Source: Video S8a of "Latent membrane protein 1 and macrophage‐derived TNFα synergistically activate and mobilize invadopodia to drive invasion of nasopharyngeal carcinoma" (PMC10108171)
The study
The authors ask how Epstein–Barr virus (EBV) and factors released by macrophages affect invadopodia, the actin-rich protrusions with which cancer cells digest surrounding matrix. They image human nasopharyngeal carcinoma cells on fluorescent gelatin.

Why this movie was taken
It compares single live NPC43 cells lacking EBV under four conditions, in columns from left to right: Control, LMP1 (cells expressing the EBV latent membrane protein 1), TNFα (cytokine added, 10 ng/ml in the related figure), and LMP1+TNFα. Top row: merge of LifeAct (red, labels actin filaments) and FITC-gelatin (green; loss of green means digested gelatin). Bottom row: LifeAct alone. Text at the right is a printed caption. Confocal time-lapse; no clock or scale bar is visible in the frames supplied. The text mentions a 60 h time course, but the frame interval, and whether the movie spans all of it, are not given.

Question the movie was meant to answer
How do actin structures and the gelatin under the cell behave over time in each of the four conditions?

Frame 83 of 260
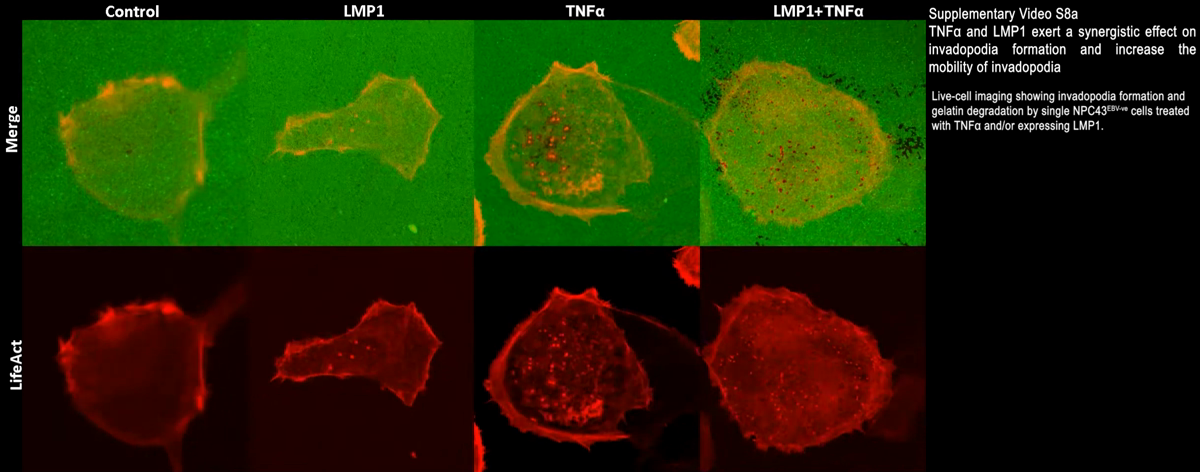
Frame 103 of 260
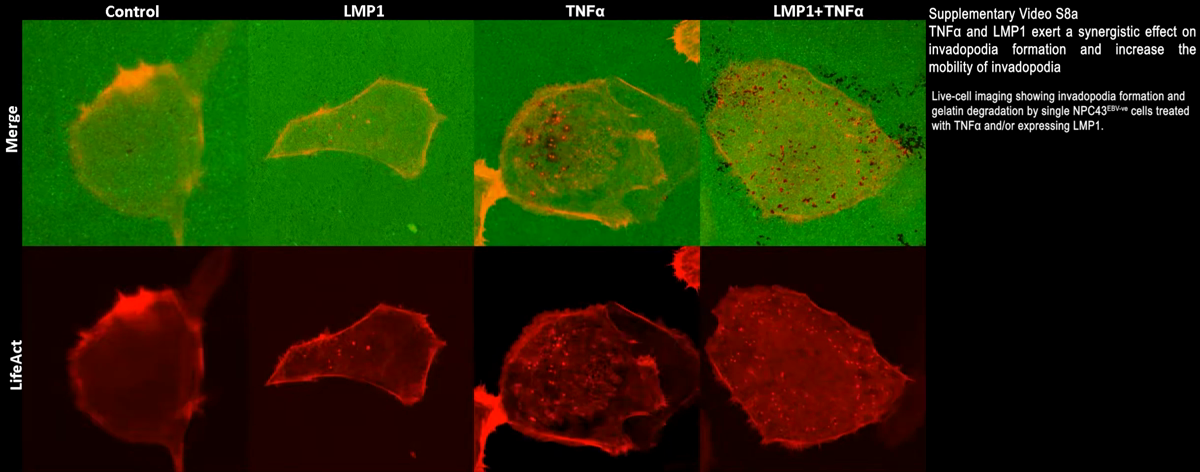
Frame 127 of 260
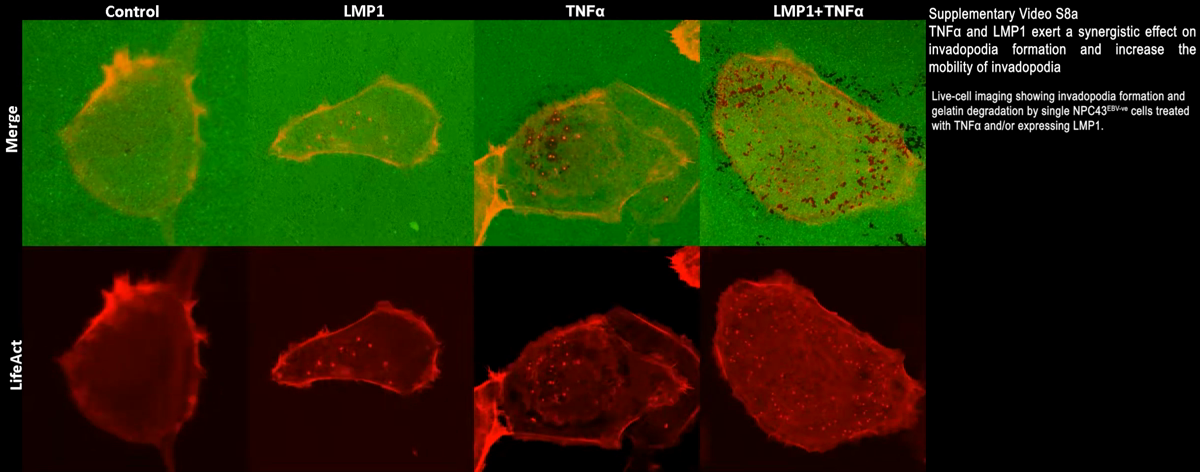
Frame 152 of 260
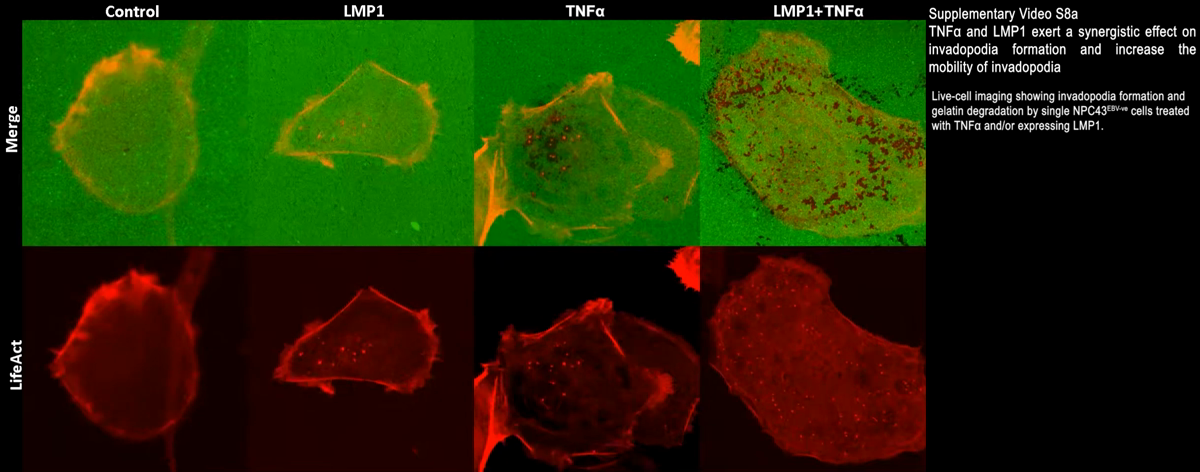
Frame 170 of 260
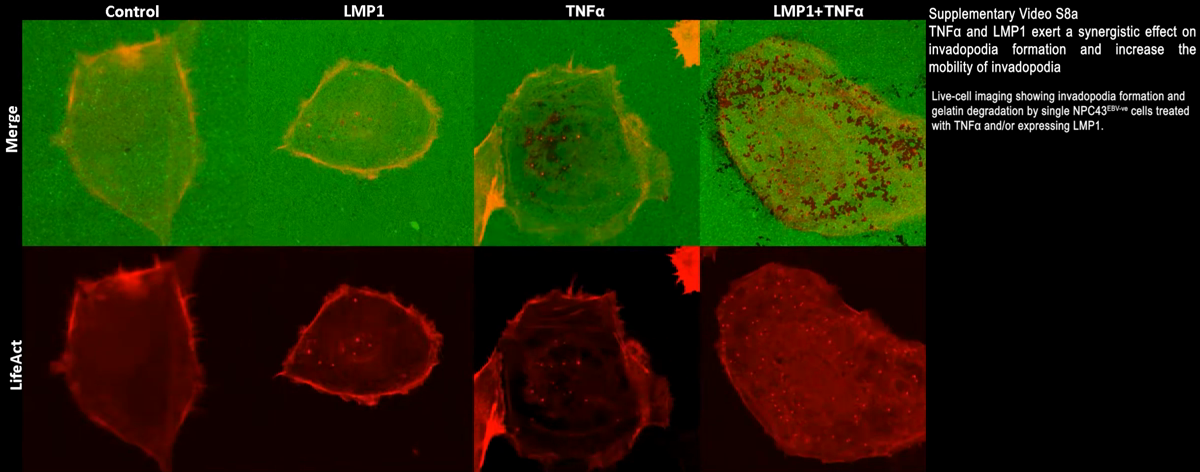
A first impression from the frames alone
A faint neighbour gains LifeAct while the TNFα cell dims, then both margins withdraw as one: possible cell fusion. Seen: the neighbour begins as a nearly unlabelled cell with its own outline. Its LifeAct rises several-fold (earlier notes: about twofold by frame 103, about fourfold before the collapse) as the TNFα cell pushes over it, while the TNFα cell's interior dims. Between frames 152 and 156 the overlap and the neighbour's outer rim pull in together, and no separate faint cell is left there. Inference: cytoplasmic mixing by fusion would explain the gain, the dimming and the joint withdrawal together. A lamella spread over the neighbour, followed by the neighbour leaving or being covered, is the main alternative. Bleaching could explain the dimming but not the neighbour's gain.

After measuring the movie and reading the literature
Faint neighbour brightens threefold; fusion not shown
In one recording, one faintly labelled cancer cell touching a bright TNFα-treated cell became about three times brighter over some six to eight hours and then pulled back, but the slow pace and a lasting bright border do not support ordinary cell fusion, and the cause is untested.

What would prove or exclude fusion, namely a membrane marker, a second cytosolic colour, nuclei or a z-stack, is absent, so the cause is untested. The observation itself holds for one pair of cells in one movie.

A faint neighbour beside the TNFα cell is flat for about 28 frames, begins to brighten near frames 83-87 and plateaus by about frame 119 at some 3.4 times its start. It brightens evenly, including its uncovered lobe and its rim, so the overlying lamella alone cannot explain it. The visible part shrinks by a fifth or more, but its summed signal doubles, so compaction of that part alone is also not enough. Steady background and bystander argue against a display change during the gain. The neighbour's rim then jumps in at frames 152-153 and both margins pull in by 158.

The fusion reading is not supported. Matching Fig. 5D to the frames gives a gain of 6-8 h, whereas a small soluble tag should mix through an open pore within minutes (my estimate). The body's median stays near 75 until frame 115 and keeps falling to the end of the movie. A bright arc lies between the two areas through frame 154.

Several measurements point the other way. The onset is fairly sharp; both areas read about 45 near frame 150; the body's sum falls 13% during the gain; and body plus right side is nearly conserved in frames 84-116. A leak would give all of these. So would, in part, a lamella advancing across the dividing line. The signal loss at withdrawal (1345 to 1180 thousand) fits material leaving the slice but does not separate one cell from two.

I favour two separate cells (about 60%), with the neighbour's own signal rising through expression or height. Gelatin sharpness dips at the onset, so the focal plane may contribute, but it recovers while the neighbour stays bright. Slow transfer through a narrow bridge remains possible.

Counts do not favour a contact effect: 1 of 3 faint cells in this panel gained, and 0 of 2 in S2, a different line filmed for 18 h. The seam's disappearance at frames 191-193 could be late merging or the cell's own arc dissolving.

The paper shows the neighbour in Fig. 5D without comment in the passages read; its Figure S5 was unavailable. TNFα-promoted carcinoma fusion is published at 1-2% in other cells, so even a true fusion here would be one more case of a known kind.

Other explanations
Open cell fusion in frames 89-152, ~8%. For: even gain, equal levels near frame 150, near-conserved sum. Against: 6-8 h ramp where a small soluble tag should mix in minutes (my diffusion estimate, no kinetic paper found); arc persists; body median does not fall until the gain is nearly over.
Slow transfer through a very narrow bridge, ~13%. For: even slow filling, onset, near-conserved sum. Against: no bridge seen; 0 of 2 S2 neighbours gained; dimming continues long after.
Overlapping lamella alone, ~3%. Against: uncovered lobe and rim rise.
Focus drift alone, ~6%, or a contributor. For: gelatin sharpness drops 9.06→7.86 (frames 80-96), overlapping the onset. Against: back to ~8.9 by frames 120-136 with the neighbour still bright; correlation only -0.33.
Display change alone, ~2%: background and bystander steady during the gain. Bleaching or lost expression may add to the body's late dimming, though the bystander does not dim.
Other or unknown, ~8%.
Separate late event: the seam at x≈654 (peak ~60 over ~30) disappears between frames 191 and 193, leaving one outline. Late merging, or the cell's own arc dissolving; levels were already equal, so undecidable.

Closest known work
Nearest opened: PMC5256027 (passages), TNFα 10 ng/ml raises fusion of oral squamous carcinoma with endothelial cells from 0.7-0.8% to 1.5-1.6%, linked to syncytin-1. Same dose, a head-and-neck carcinoma; differs in partner cell, two-colour endpoint counts. Its low rate makes one chance fusion unlikely.
PMC5894245 (passages): TNFα 100 ng/ml fusion of breast epithelial and cancer cells, MMP9-dependent; Cre-LoxP reporter.
Not opened, openings only: PMC6604204; nanotube transfer PMC3124493, PMC3302868, PMC6678395.
Left as new: only the single, unexplained slow gain in one nasopharyngeal carcinoma cell. One search found no fusion paper in this cancer, which is limited evidence.

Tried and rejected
Rejected as sole causes: display change, splice at 152-153, overlap alone, focus drift alone, compaction of the exposed area alone. The plot in a check mixed colour channels and was redone. Mass balance is inconclusive: the panel crops the neighbour, the lamella crosses the dividing line, and a bright third cell enters at left. S2 boxes at frames 90, 110 and 120 partly fell on rims and were excluded. A search on fusion kinetics gave nothing useful; a planned search on TNFα-driven promoters did not run because calls were used up.

